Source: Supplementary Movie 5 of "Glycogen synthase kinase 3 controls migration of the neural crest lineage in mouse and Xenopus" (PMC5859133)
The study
The authors ask what the kinase GSK3 (two genes, GSK3α and GSK3β) does in neural crest cells, using mouse and Xenopus embryos, explants in culture, gene deletion and inhibitors.

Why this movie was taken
It compares control and mutant cells in one dish. Two sets of mouse cranial neural crest explants were plated together. Controls are Cre negative (GSK3α fl/fl; GSK3β fl/fl; Rosa mTmG/+) and carry red membrane Tomato. Mutants also carry the tamoxifen-inducible pCAGG::CreERtm; in them Cre deletes both GSK3 genes and switches the reporter to green membrane GFP. So red marks control cell membranes and green marks mutant cell membranes. In general, explants in this study are neural plates from e8.5 embryos cultured on Matrigel, and 4-OH-tamoxifen is given at 2 µg/ml for 24 h. This is a single merged two-colour fluorescence view, 10 frames. The frame interval, total duration and scale are not given, and no clock or scale bar is visible in the frames supplied.

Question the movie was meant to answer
How do control and GSK3-deleted neural crest cells compare in their movement and in the protrusions at their edges?

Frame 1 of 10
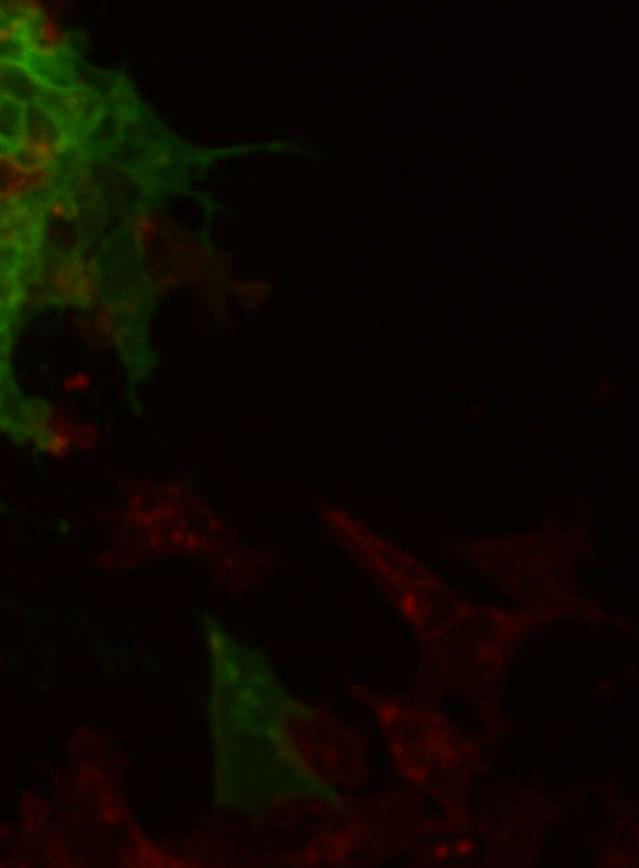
Cranial neural crest cells leave the neural plate by loosening their junctions with neighbours and crawling out over matrix. In migrating cells generally, Rac-driven branched actin pushes out a broad lamellipodium at the front, new integrin adhesions grip the substrate, and myosin pulls up the rear, while contact between cells helps turn them outward. GSK3 is a kinase that restrains β-catenin and also phosphorylates regulators of microtubules, adhesions and actin, so losing both genes could disturb adhesion, polarity or protrusion. Plating both genotypes in one dish gives them the same medium and matrix.

At the start, the GFP-marked mutant cells mostly sit in a compact sheet with membranes pressed together. At its free edge they extend a long, thin process and shorter, branched ones into empty substrate, rather than a broad fan. The Tomato-marked controls nearest the sheet are spread, separated by gaps or joined by narrow contacts, and several are elongated, as expected of dispersing mesenchymal cells; farther back, others are still crowded together. One mutant cell lies apart from its sheet, broad and angular, with controls pressed against two of its sides. It may have separated before GSK3 protein was lost, or been carried there at plating, so it does not show that mutant cells can detach. Mixed signal within the sheet probably reflects leftover Tomato after recent recombination, unrecombined cells or overlap. A single frame cannot show speed, and the two explants may have started from different positions.

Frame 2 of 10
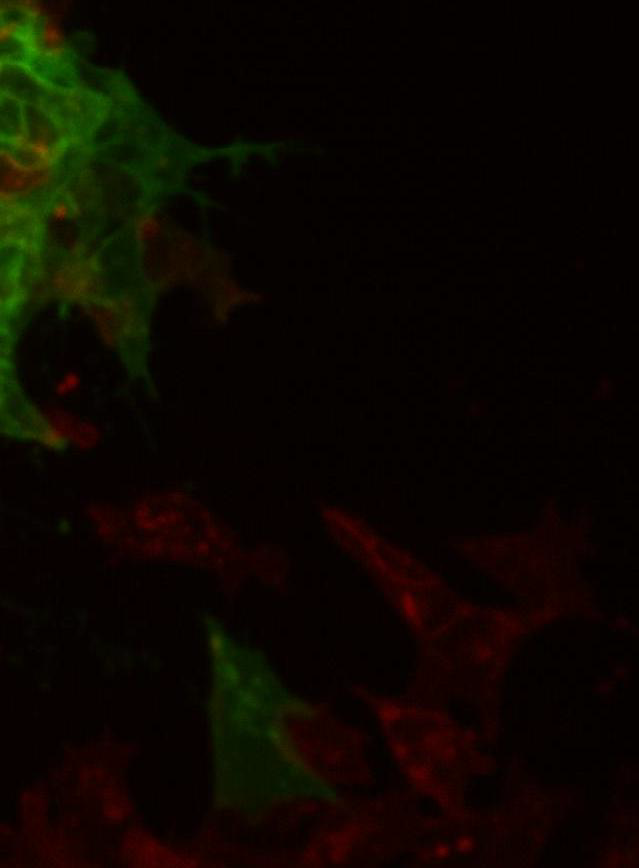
The mutant cells at the sheet's free edge are rebuilding their protrusions without advancing. The long process keeps its length and direction but sprouts short side spikes along its shaft, while the smaller branched process beside it thins. Below, another mutant cell splits its single pointed end into two short prongs, with a faint thread reaching further, and the neighbouring mixed-signal cell exchanges a blunt tip for a forked one. Actin is therefore probably still polymerising, but in narrow bundles rather than a broad, Rac-driven branched front; a membrane reporter cannot show this directly. At the sheet's lower corner, the margin tightens into a smooth concave arc, suggesting tension between anchored points.

The control cell nearest the sheet reshapes more as a whole, its outline and internal membranes shifting as one end sharpens and the other rounds into a lobe. Other controls mostly hold position, as does the isolated mutant cell, so one interval shows no clear difference in speed.

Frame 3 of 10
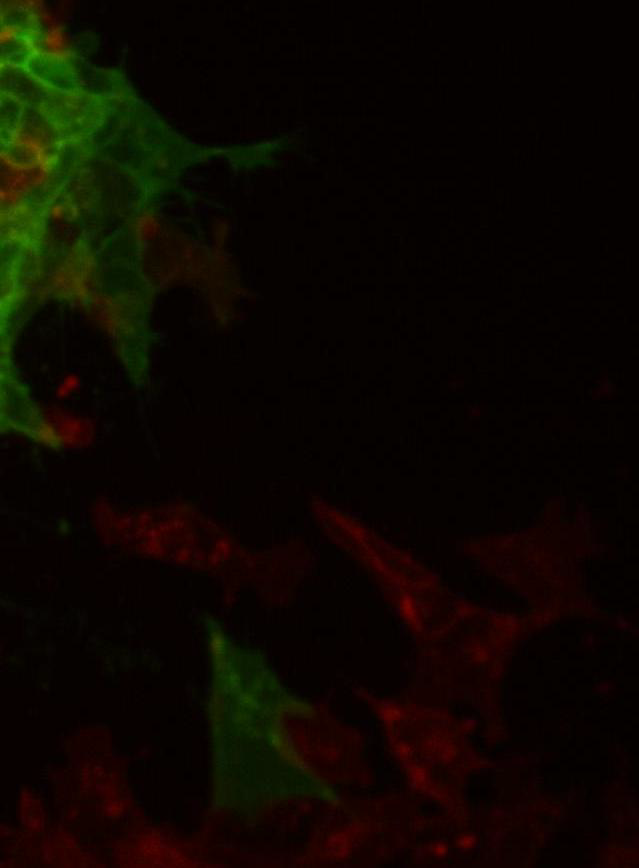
The control cell nearest the sheet now shows directional protrusion: its rounded lobe spreads into a broader, thin flap away from the mutant sheet, while the opposite end draws in slightly. Its bright internal membranes, probably endosomes or Golgi, rearrange as it does so. A broad front with a following rear is what Rac-driven branched actin and myosin contraction would produce, though neither is labelled. The elongated control cell also pushes its narrow tip a little further out.

The mutant edge cells keep remodelling with little net gain. On the long process, the side spikes give way to a wider, forked end, so mutant protrusions can broaden locally, but most of the faint tip beyond is lost. The lower mutant cell's prongs pull back to a blunter end, with a new side spike and a faint thread still ahead, perhaps a retraction fibre left on the matrix. The mixed-signal cell keeps short prongs but partly fills the notch between them, and raises a new projection from its opposite side, so it too is testing several directions at once. The isolated mutant cell barely changes.

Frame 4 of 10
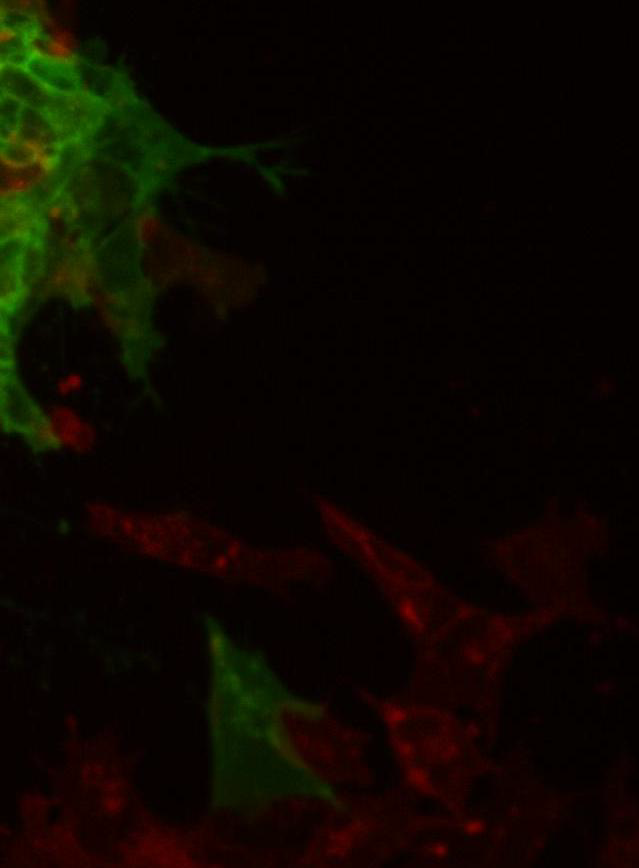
The mutant edge process now splits into separate thin branches: one stays nearly in line with the shaft, while the other turns aside and ends in a small fork. The wider tip seen earlier has therefore not become a stable lamellipodium. The lower mutant cell stays blunt but gains a fine, forked extension on a new course, which fits active, filopodium-like protrusion better than a passive retraction fibre. Loss of GSK3 may leave actin assembly running without the coordination or adhesion turnover needed to build one persistent front.

The mixed-signal cell instead merges its projections into a broad lobe reaching outward. Its weak GFP and remaining Tomato leave its GSK3 status uncertain, so it is not a clean counterexample.

The control cell nearest the sheet extends its flap further the same way, but its rear has not followed, so the cell lengthens. Another control withdraws its pointed side, as a retracting edge would. The isolated mutant cell stays nearly unchanged.

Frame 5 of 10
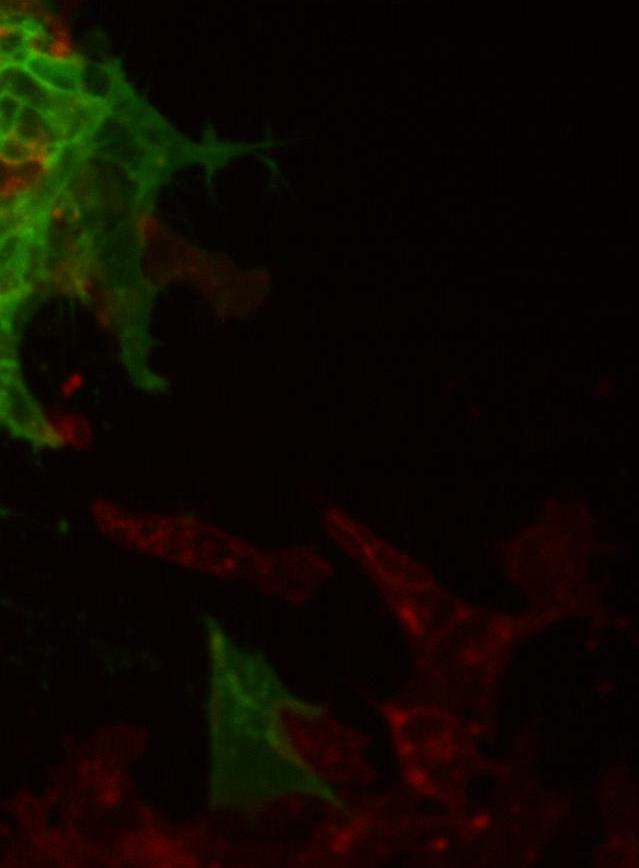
The mutant edge cells are still redistributing protrusions rather than advancing a common front. The long process thickens near its base and sends out new spikes on both sides, while its bent side branch thins to fine threads. The lower mutant cell replaces its forked filopodia with a wider foot that turns sideways as the shaft behind it narrows. Filopodia may have found an anchorage that the cell then filled in, so GSK3-deleted cells can widen a tip locally. Along the sheet's concave margin, a small bulge draws back and fine parallel threads span the gap, probably retraction fibres still held by adhesions.

The control cell nearest the sheet widens its front into a lobe without reaching further, and its rear tip barely moves, so the cell pauses in its lengthening rather than pulling itself forward. Another control spreads a broad lobe where it was spiky, but the elongated one withdraws its tip, so not every control is advancing. The mixed-signal cell fans out further from a narrower neck. The isolated mutant stays put.

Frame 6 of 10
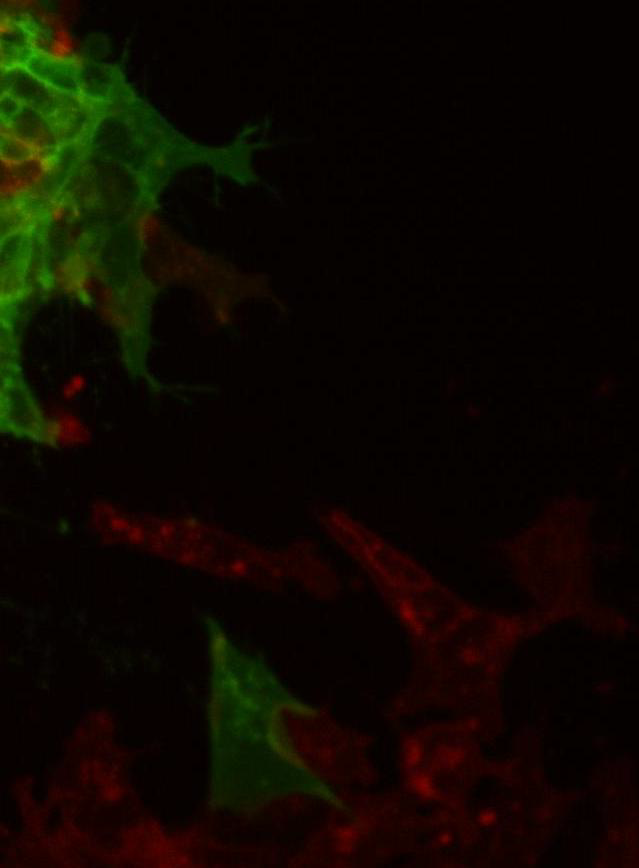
The mutant edge cells swap one protrusion type for another at the same sites, without carrying the cell bodies outward. The long process loses its bent branch, and its end fills into a wide foot fringed with branched filopodia, while thin threads still reach ahead of it. The lower mutant cell does the reverse: its sideways foot collapses to fine, forked threads that reach further along the same course. This weakens the idea that a filled-in anchorage would hold. Actin assembly seems intact, and the short life of each foot probably reflects adhesions that fail to mature or poorly coordinated Rac activity and contraction.

The mixed-signal cell's fan also breaks into two prongs, one with a brighter tip, where membrane may be folding as it retracts.

The control nearest the sheet nudges its front forward again, but its rear barely moves. Another control draws in its pointed side and rounds up, and the control next to it at once extends a narrow arm along the vacated space, as a cell would when a neighbour stops blocking its protrusion. A control at the far lower edge pushes out a ragged projection, so controls are not uniformly smooth-edged. The isolated mutant keeps its shape, suggesting firm anchorage.

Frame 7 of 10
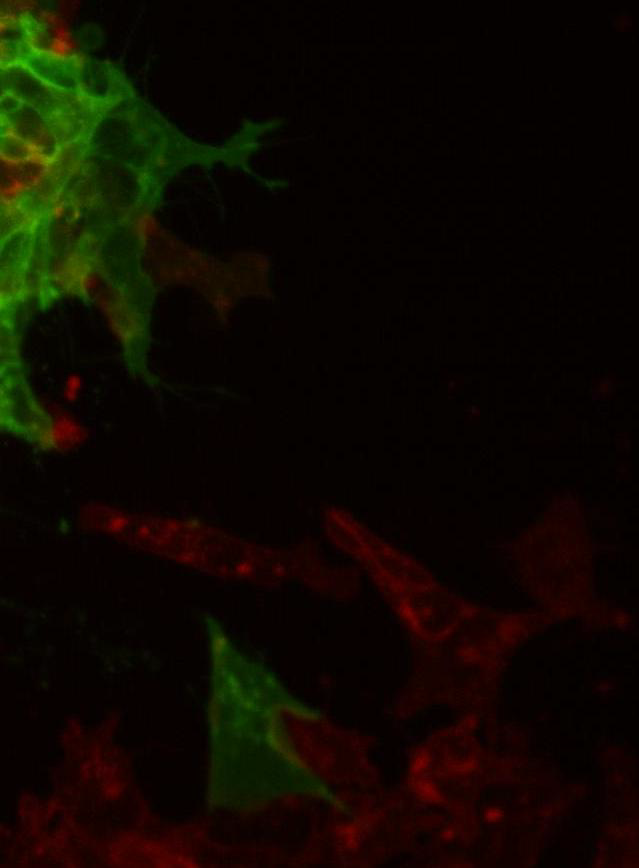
The mutant edge process again turns a wide foot into branches. The middle of its front draws back, leaving a tapered upper arm and a thin lower one that ends in its own small foot, so membrane retracts between the points that still hold or extend. This fits patchy adhesion and scattered sites of actin assembly better than a failure to protrude. The lower mutant cell's threads reach further but grow fainter, and its body does not follow.

The mixed-signal cell refills its outer prong into a square-ended lobe, so the previous split was not the start of a lasting withdrawal.

The control nearest the sheet pushes its thin front onward until it appears to touch the elongated control's flank, but its opposite end also rounds out toward the sheet. It is stretching at both ends rather than travelling as a whole. The elongated control's tip blunts, and the far lower control spreads its ragged edge. The isolated mutant still holds its shape.

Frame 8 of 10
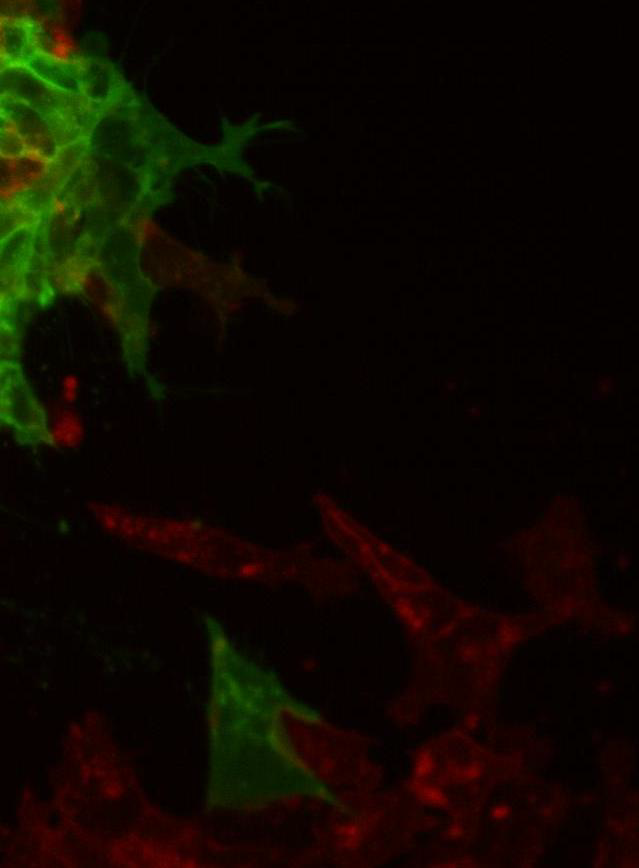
The mutant edge cells again rearrange their tips while their bodies stay put. On the long process, the upper arm sprouts several new spikes, and the lower arm shortens and thickens as its small foot draws back. The lower mutant cell prunes its cluster of threads to one long, straight, faint one and builds a stubby foot at its base, but the foot does not run out along that thread. Protrusion is evidently active; what seems to be missing is adhesion or Rac activity stable enough to hold one front.

The mixed-signal cell's square lobe collapses into a thin finger that reaches further out, with a fine tail below, probably a retraction fibre where its other prong was attached.

The control nearest the sheet draws in and sharpens its rounded rear, as myosin-driven retraction would do, while its front stays spread against the elongated control's flank. The rear swelling in the last interval was therefore brief, and front and rear may act in turn. The elongated control's tip sharpens and extends slightly again. The isolated mutant keeps its overall shape, but short, hair-like filopodia become clearer along its one free slanting edge, so this cell is anchored rather than inert.

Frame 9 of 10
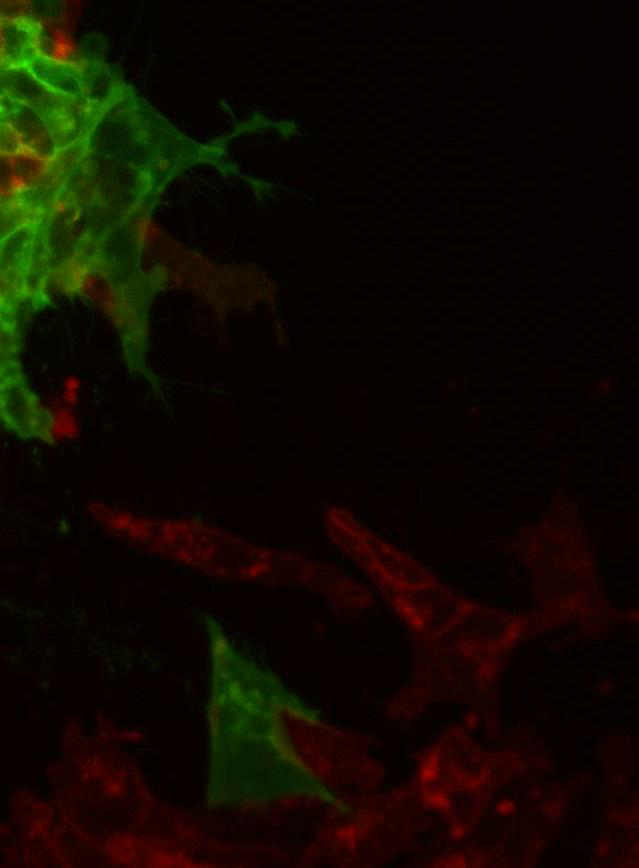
The mutant edge cells keep losing the membrane between their protrusions faster than they consolidate it. On the long process, the web joining the two arms draws back toward the cell, so the fork deepens. Most of the upper arm's recent spikes are gone and its tip swells into a small foot, while the lower arm thins to a fringed end with a faint thread. The lower mutant cell's stubby foot shrinks to fine filopodia, yet a small lobe bulges from its flank against the mixed-signal cell, so protrusive sites remain scattered around the cell. The mixed-signal cell swaps its outward finger for a broad, square front with a thin projection to one side.

The control nearest the sheet narrows its front and slides it further along the elongated control's flank, where a thin gap reopens between them. Its bright internal membranes spread into the formerly thin flap, as if cell contents follow the protrusion, and its rear tip stays put. The elongated control's tip pulls back and blunts. Both changes could be a mild response to the contact, though that tip has cycled this way before. The isolated mutant keeps its outline and the fine filopodia on its free edge.

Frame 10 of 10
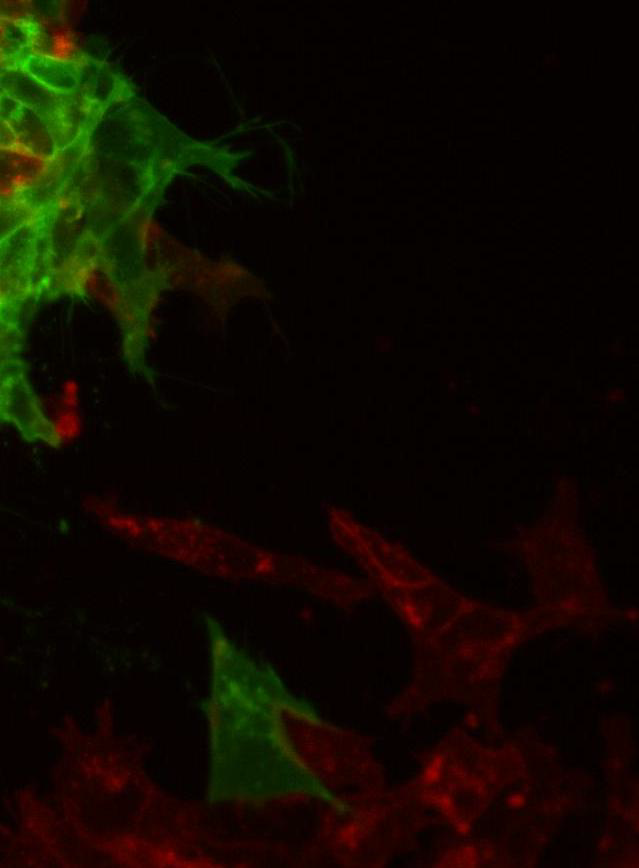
The mutant edge process loses an arm and refills its base at once. Its upper arm collapses to fine threads, some bowed well ahead as if partly released retraction fibres, while the cleft between the arms fills into a short, spiky foot, so the membrane loss there was temporary. The lower mutant cell regrows a filopodium, and its flank lobe merges into a broader contact with the mixed-signal cell, whose square front collapses to a taper and a trailing thread.

The control nearest the sheet closes the gap and again rests its front against the elongated control; neither turns away, so any contact response is slight. A faint control beyond the elongated one draws its outer end up into a taller, narrow peak. The isolated mutant still holds its outline but keeps filopodia on its free edge.

Across the movie, mutant edge cells protrude constantly but gain little ground, whereas this control builds a more sustained front, advancing it by more than half the cell's starting length while its rear stays near where it began. In fibroblasts, loss of Rac1 abolishes lamellipodia but leaves filopodia and spreading (PMC3817791), a broadly similar pattern. GSK3 is probably needed to coordinate Rac activity and adhesion turnover rather than for protrusion itself, but so few cells, with several controls also nearly stationary, cannot establish a speed difference.

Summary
Cranial neural crest cells migrate by coupling actin-driven protrusion to adhesion turnover and rear retraction; GSK3 can regulate all three. No interval is given, so times are frame numbers. Mutant cells at the sheet edge protruded throughout but gained little ground. The long process was thin in frame 1, forked in 3, a wide foot with filopodia in 6, two-armed by 7, and a short, spiky foot with bowed threads in 10. Its neighbour cycled between blunt ends, feet and threads (frames 3–10). The control nearest the sheet advanced its front from frame 1, narrowed into a spindle by 4, and reached the elongated control's flank in 7. By frame 9 the front had gained more than half the cell's starting length while the rear shifted slightly the other way, so it mainly lengthened, to about half its original width. Other controls reshaped locally. The isolated mutant kept its outline but showed fine filopodia on its free edge late on (frames 7–10). Both reporters brightened about equally, some 1.6-fold, so this reflects no genotype difference, and threads are easier to see late. Actin assembly therefore probably persists without GSK3, while coordination of Rac activity and adhesion is disturbed. Neither was labelled, so that mechanism is a guess; the mix of filopodia without a stable lamellipodium broadly resembles Rac1-null fibroblasts (PMC3817791).

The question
The movie answers the question partly. For protrusions, it shows a difference: mutant edge cells make narrow, branched, short-lived extensions (frames 1, 3, 6, 8, 10), while one control carries the same front forward from frame 1 to frame 9, and another keeps an arm it extends in frame 6. The division is not absolute, because mutants form transient wide feet (frame 6) and some controls have ragged edges (frames 6–10). For movement, the evidence is weak: the mutant sheet edge barely advances, but most controls also stay near their starting positions. Mutants are mostly in a sheet, while the controls facing them are more spread out, so crowding and genotype are confounded. Few cells and no time scale prevent comparison of speed.

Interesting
First, the isolated mutant keeps its angular outline in every frame while mutants at the sheet edge remodel, yet filopodia appear on its one open edge. Stable adhesions or the controls pressed against it could pin it, or it could be a different cell type. I am confident of the stillness, not the cause. Imaging paxillin turnover and staining for Sox10 in many isolated mutants would test this.

Second, the control's front touches the elongated control in frames 7–8, a thin gap reopens in 9, and it closes again in 10, without either cell turning away. Colliding Xenopus neural crest cells mostly separate within 15 minutes (PMC5988567), but with no time scale here a failed response cannot be claimed, so confidence is low. Longer imaging of control–control, control–mutant and mutant–mutant collisions, with N-cadherin labelled, would help.

Third, mutant protrusions repeatedly rebuild near the same sites, with threads that can outlast a foot (frames 6–10). Residual adhesions may bias where actin assembles next. I am moderately sure of the recurrence, less of the mechanism. Co-imaging F-actin, paxillin and a Rac sensor would distinguish filopodia from retraction fibres and show whether adhesions precede regrowth.

